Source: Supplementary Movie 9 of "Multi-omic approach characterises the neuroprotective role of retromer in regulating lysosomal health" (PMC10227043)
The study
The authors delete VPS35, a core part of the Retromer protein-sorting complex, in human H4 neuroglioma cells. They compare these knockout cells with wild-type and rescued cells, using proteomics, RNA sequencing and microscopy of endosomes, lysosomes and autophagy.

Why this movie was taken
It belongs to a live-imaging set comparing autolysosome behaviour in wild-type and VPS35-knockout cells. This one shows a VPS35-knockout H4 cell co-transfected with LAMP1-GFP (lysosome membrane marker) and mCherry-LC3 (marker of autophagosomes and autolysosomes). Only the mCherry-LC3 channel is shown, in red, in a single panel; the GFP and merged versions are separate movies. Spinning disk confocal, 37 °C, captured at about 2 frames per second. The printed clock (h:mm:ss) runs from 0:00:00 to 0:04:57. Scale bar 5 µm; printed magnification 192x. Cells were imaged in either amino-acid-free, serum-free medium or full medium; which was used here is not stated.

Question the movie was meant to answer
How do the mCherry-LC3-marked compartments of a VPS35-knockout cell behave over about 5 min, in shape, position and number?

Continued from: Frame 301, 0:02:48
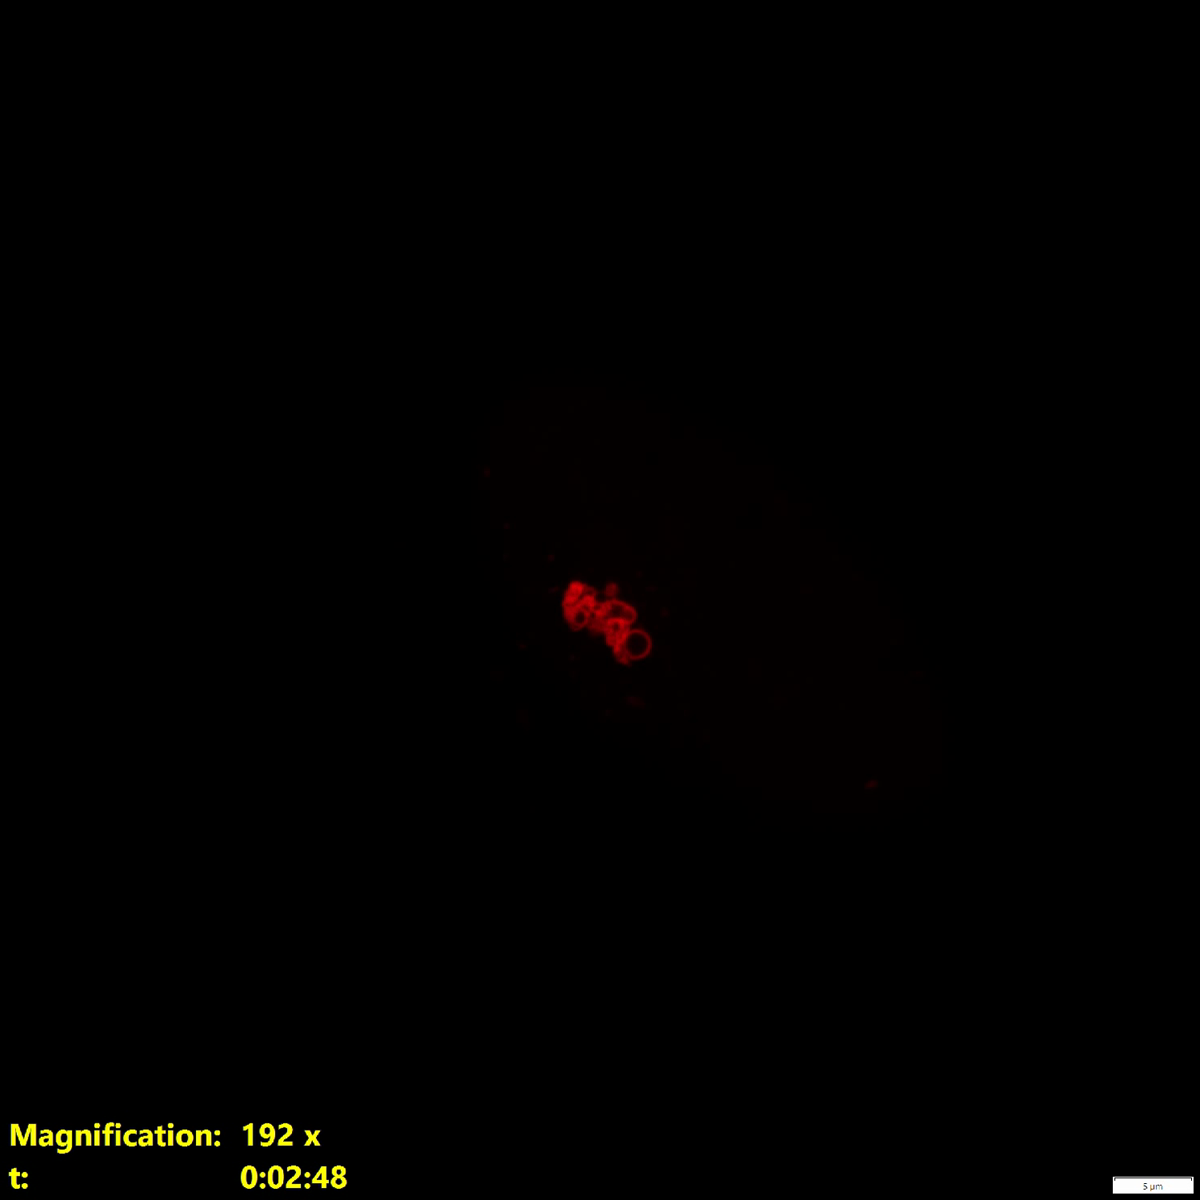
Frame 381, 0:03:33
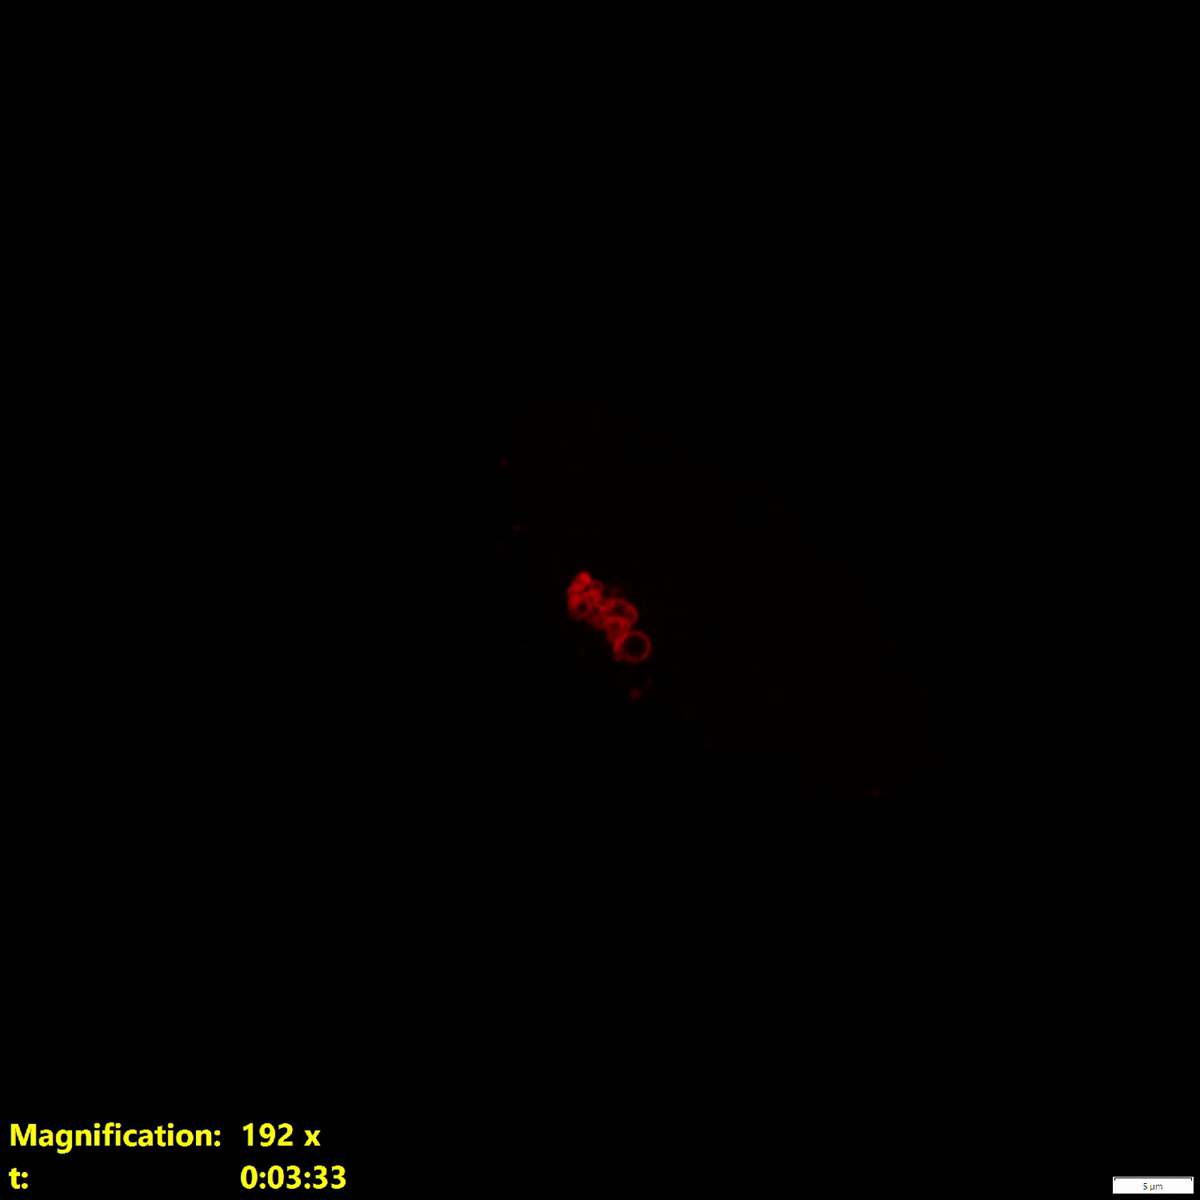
The knockout cell's LC3-positive upper group moves as a linked unit, reverses, then pauses. Its turn continues slightly to about 0:02:56, then the tip swings back by about 1 µm by 0:03:10, undoing most of that turn (about 10°), and holds almost still. A ring at the group's base shifts the same way, so a push or pull is probably being passed between tethered compartments. Several small rings remain separate beside the tip, giving no sign of fusion. The largest vacuole drifts only about 0.2 µm with no clear change in diameter, so over 3.5 min it has neither visibly shrunk nor been consumed.

The punctum beside the upper group fades, returns at 0:03:25, then fades again. This favours movement through the optical section over steady LC3 recruitment. Below the cluster, a faint elongated structure gives way within the last 8 s to a compact spot with a dimmer companion, through convergence, recruitment or focus. At the far end of the nucleus, the punctum travels nearly 3 µm inward before it is lost around 0:03:03. Another appears about 4.5 µm away near 0:03:11, probably a different carrier, and from 0:03:16 covers about 2 µm in 5 s before stopping. Small carriers therefore keep moving in short runs and pauses.

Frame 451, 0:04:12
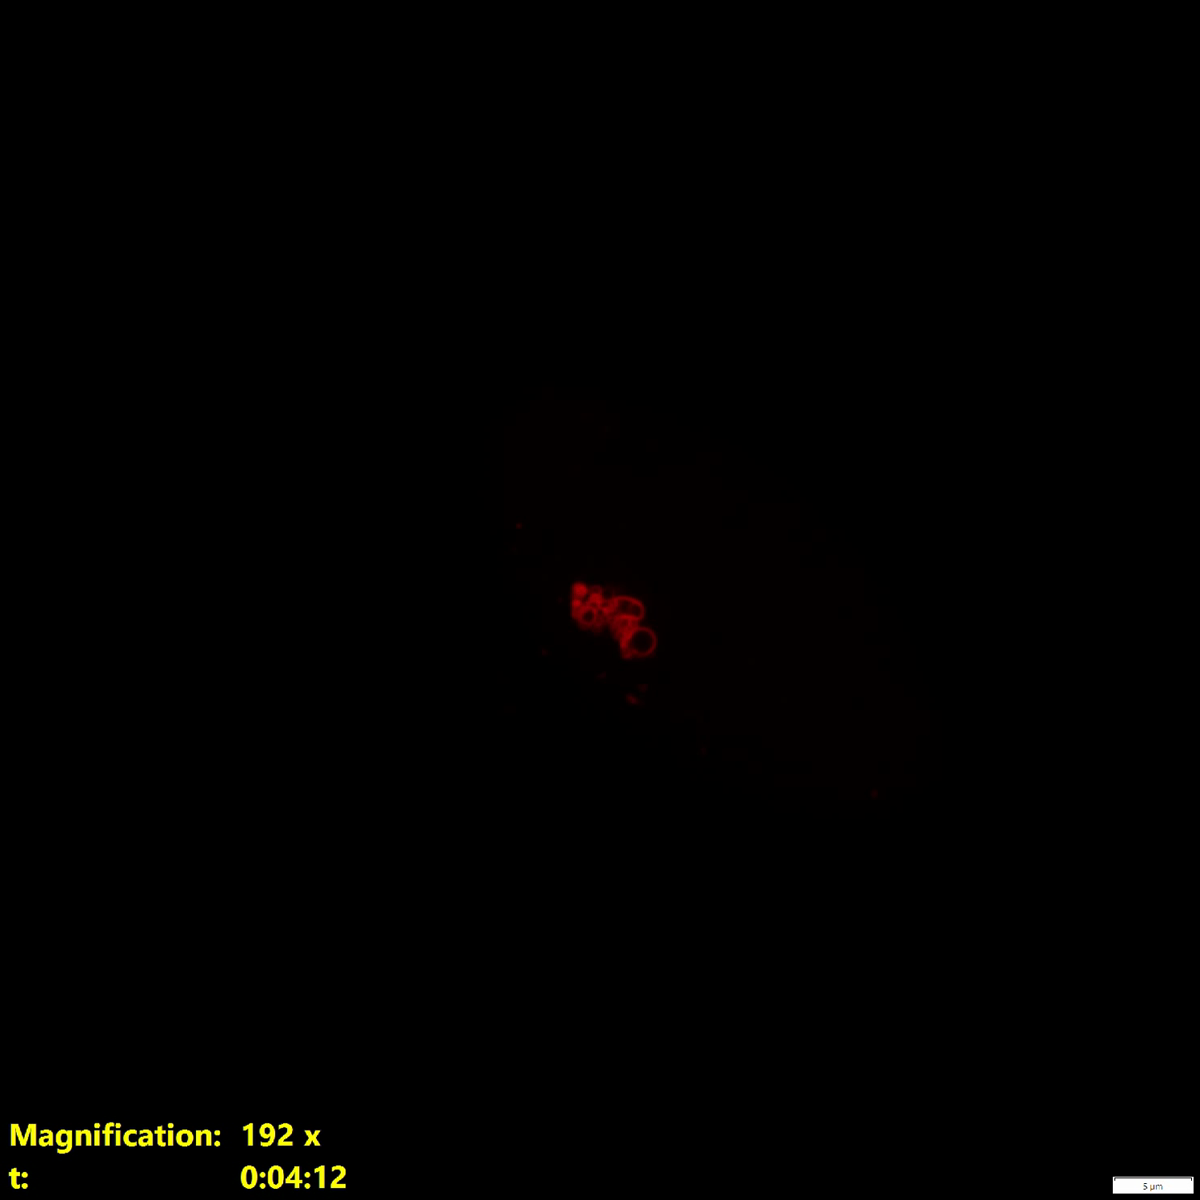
The knockout cell's LC3-positive cluster swings as a connected body, undoing the earlier return and turning again in the direction of its first swing. From roughly 0:03:46 to 0:04:12 the upper tip shifts about 0.8 µm, while the largest vacuole shifts about 0.5 µm, its biggest displacement over any interval so far. The line between them turns by about 12° and shortens by about 0.4 µm, so the assembly mainly turns but also folds or packs a little. That supports linked compartments under shifting motor or cytoskeletal forces, although whole-cell movement could add to it. The turn spreads the dense tip into a rounded body, smaller spots and a clear ring, again without resolved fusion or budding. The middle vacuole stretches into a broader, flatter dome, and from about 0:04:06 a faint partition crosses its lumen, either an internal membrane or a neighbour overlapping it. The largest vacuole nearly keeps its diameter.

Small carriers are quieter. The punctum at the far end of the nucleus stays throughout, wandering about half a micrometre and back, as if paused or tethered. Below the cluster, the compact spot elongates but its companion remains separate, giving no evidence that they merged. Another punctum near the nuclear rim closest to the cluster becomes clear around 0:03:52 and stays almost in place.

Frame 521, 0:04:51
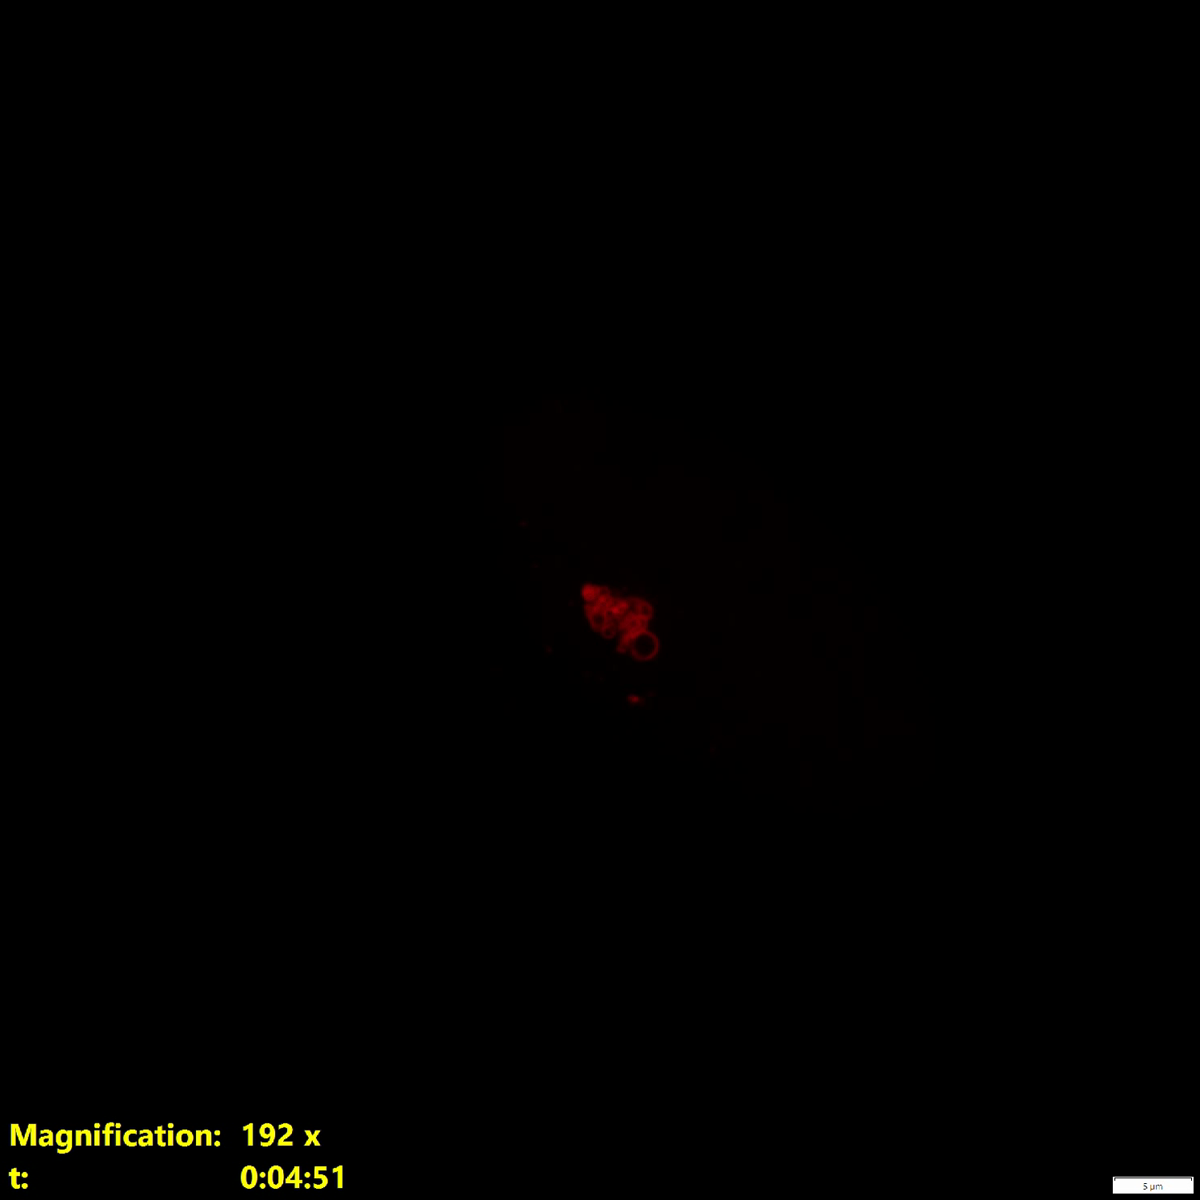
The knockout cell's LC3-positive cluster first turns further in the same direction, by about 9° to 0:04:39, then reverses by about 11° and packs more tightly. The upper tip moves about 0.7 µm each way, while the largest vacuole shifts only about 0.35 µm. This back-and-forth motion suggests linked compartments under changing motor or cytoskeletal forces rather than steady transport. In the first 5 s the largest vacuole's dark lumen narrows by about a tenth in this section and only partly recovers; because it happens during the turn, tilting or a neighbour overlapping its edge is more likely than fluid loss, but slight shrinkage is possible.

The middle vacuole changes most. The partition across its lumen is distinct from 0:04:17, and by the end its outer rim has faded while a smaller ring and crowded membrane lie within its outline. Fission is possible, but a neighbour sliding across it during the turn would look the same, and no daughter separates.

The previously paused punctum at the far end of the nucleus heads about 2 µm inward from 0:04:19 to 0:04:38, shows briefly about 1.5 µm further on, then disappears, probably from focus. Below the cluster, the elongated spot becomes compact and brighter beside its faint companion, through rounding, recruitment or focus. Over nearly five minutes, small carriers remain mobile while the largest vacuole persists; that alone cannot show blocked degradation.

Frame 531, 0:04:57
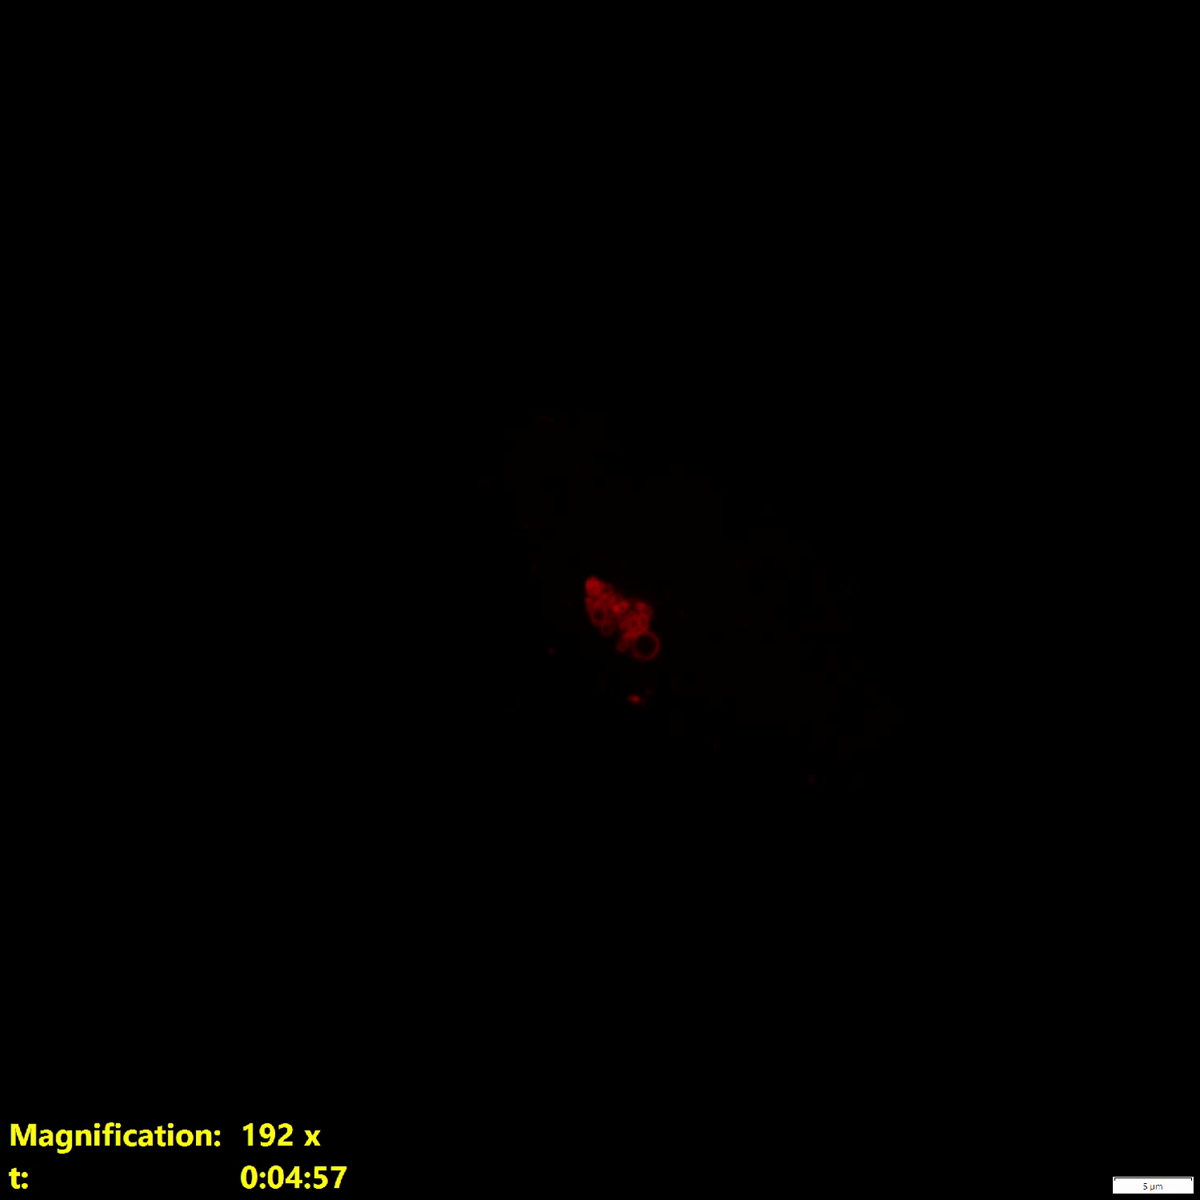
The knockout cell's LC3-positive cluster ends the movie still being pulled about as a linked but stretchable assembly. In these last 6 s the upper tip moves steadily by about 0.5 µm, while the largest vacuole shifts by no more than 0.1 µm at nearly constant diameter. The line between them turns by about 8° and lengthens by roughly 0.2 µm, and the gap between the upper and lower groups becomes clearer, so this is mainly turning with slight stretching, probably under motor or cytoskeletal forces.

Where the broad middle vacuole lay, several small rings and bright bodies now stand out. Its arched outline dims but can still be traced around them, so the vacuole more likely leaves the optical section while smaller neighbours rotate in than divides into them. Fission remains possible, but no neck or departing daughter is resolved.

The paired spots below the cluster barely move, and a faint punctum near the far end of the nucleus becomes clearer, probably by entering focus. Overall, the compartments stay mobile and pliable, with no definite fusion or tubulation and no loss of the largest vacuole. In the paper's wild-type LC3 recording, by contrast, an autolysosome repeatedly extends LC3-marked tubules, so such tubules can be seen with this reporter. One cell of each kind cannot establish the difference, and slowed turnover would need flux measurements.

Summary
Autophagosomes normally carry cytoplasm to lysosomes, and mCherry-LC3 remains visible after fusion. In this VPS35-knockout cell most membrane-bound LC3 lay in one cluster about 6 µm long beside the nucleus, on the rims of dark-lumened vacuoles. The largest, just under 2 µm across, also carried LAMP1 in the companion channel, so it is probably an enlarged autolysosome. It persisted for all 4:57 and ended about 1.2 µm from where it began; its lumen held its diameter within a few percent until about 0:04:12, then narrowed by about a tenth in this optical section, probably through tilting. Its neighbours pressed and reshaped one another through 0:02:10. The assembly then swung one way at 0:02:16–0:02:56, mostly back by 0:03:10, further the first way at 0:03:46–0:04:39, and back again by the end, as if tethered vesicles were pulled by motors or the cytoskeleton. A partition crossed the middle vacuole from about 0:04:06, and its outline faded among small rings at the end. Small puncta made short runs and pauses, including two that ran nearly 4 µm toward the cluster along nearly the same path at 0:00:44 and 0:00:56. LC3 on the largest rim and in the nucleus dimmed in parallel, to about 40–45% of the start, so photobleaching probably dominates and dimming cannot be read as degradation.

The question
The movie answers partly. Shape: the largest vacuole stays nearly round (0:00:00 to 0:04:57), while the middle one changes from oval to dome and is only faintly traceable at the end (compare 0:04:12 with 0:04:57). Position: the cluster stays in one region but turns back and forth and stretches slightly (0:02:48, 0:03:10, 0:04:39, 0:04:57), while small puncta travel micrometres. Number: the largest vacuole persists, but crowded rings and puncta crossing the optical section cannot be counted reliably, and no fusion, fission or tubulation is definite. The wild-type LC3 recording shows an autolysosome repeatedly extending tubules, which fits impaired tubulation here; loss of tubulation enlarges autolysosomes in WHAMM-knockout cells (PMC6697732). One cell of each kind, in unstated medium, cannot show that VPS35 loss is the cause or that turnover is slowed.

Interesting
First, LC3 stays on the rims of large vacuoles. This could mean slow removal by ATG4, or direct LC3 conjugation to stressed endolysosomes. The rim pattern is clear; its cause is unknown, and LAMP1 does not decide it because both would carry it. Direct conjugation does not need ATG13 (PMC10561555) and often needs the ATG16L1 WD40 domain (PMC5813257), though TECPR1 offers another route (PMC10761082). Comparing ATG13 knockout, a WD40 mutant and TECPR1 loss would separate these.

Second, the cluster turns as a linked body yet stretches slightly. I am fairly confident of the coordinated movement, less so of tethering, since crowding or whole-cell movement could contribute. Nocodazole, dynein inhibition, actin disruption and depletion of candidate tethers such as HOPS would test this, with a cell-body marker as reference.

Third, the largest vacuole stays round while the middle one deforms. The companion channel shows little LAMP1 on the middle one's outer rim, so it may be an autophagosome that has not fully fused, with a softer membrane. Its partition and small rings are more likely overlapping neighbours than fission. These are guesses. Fast z-stacks with LAMP1, a membrane-tension probe and osmotic shifts would test them.

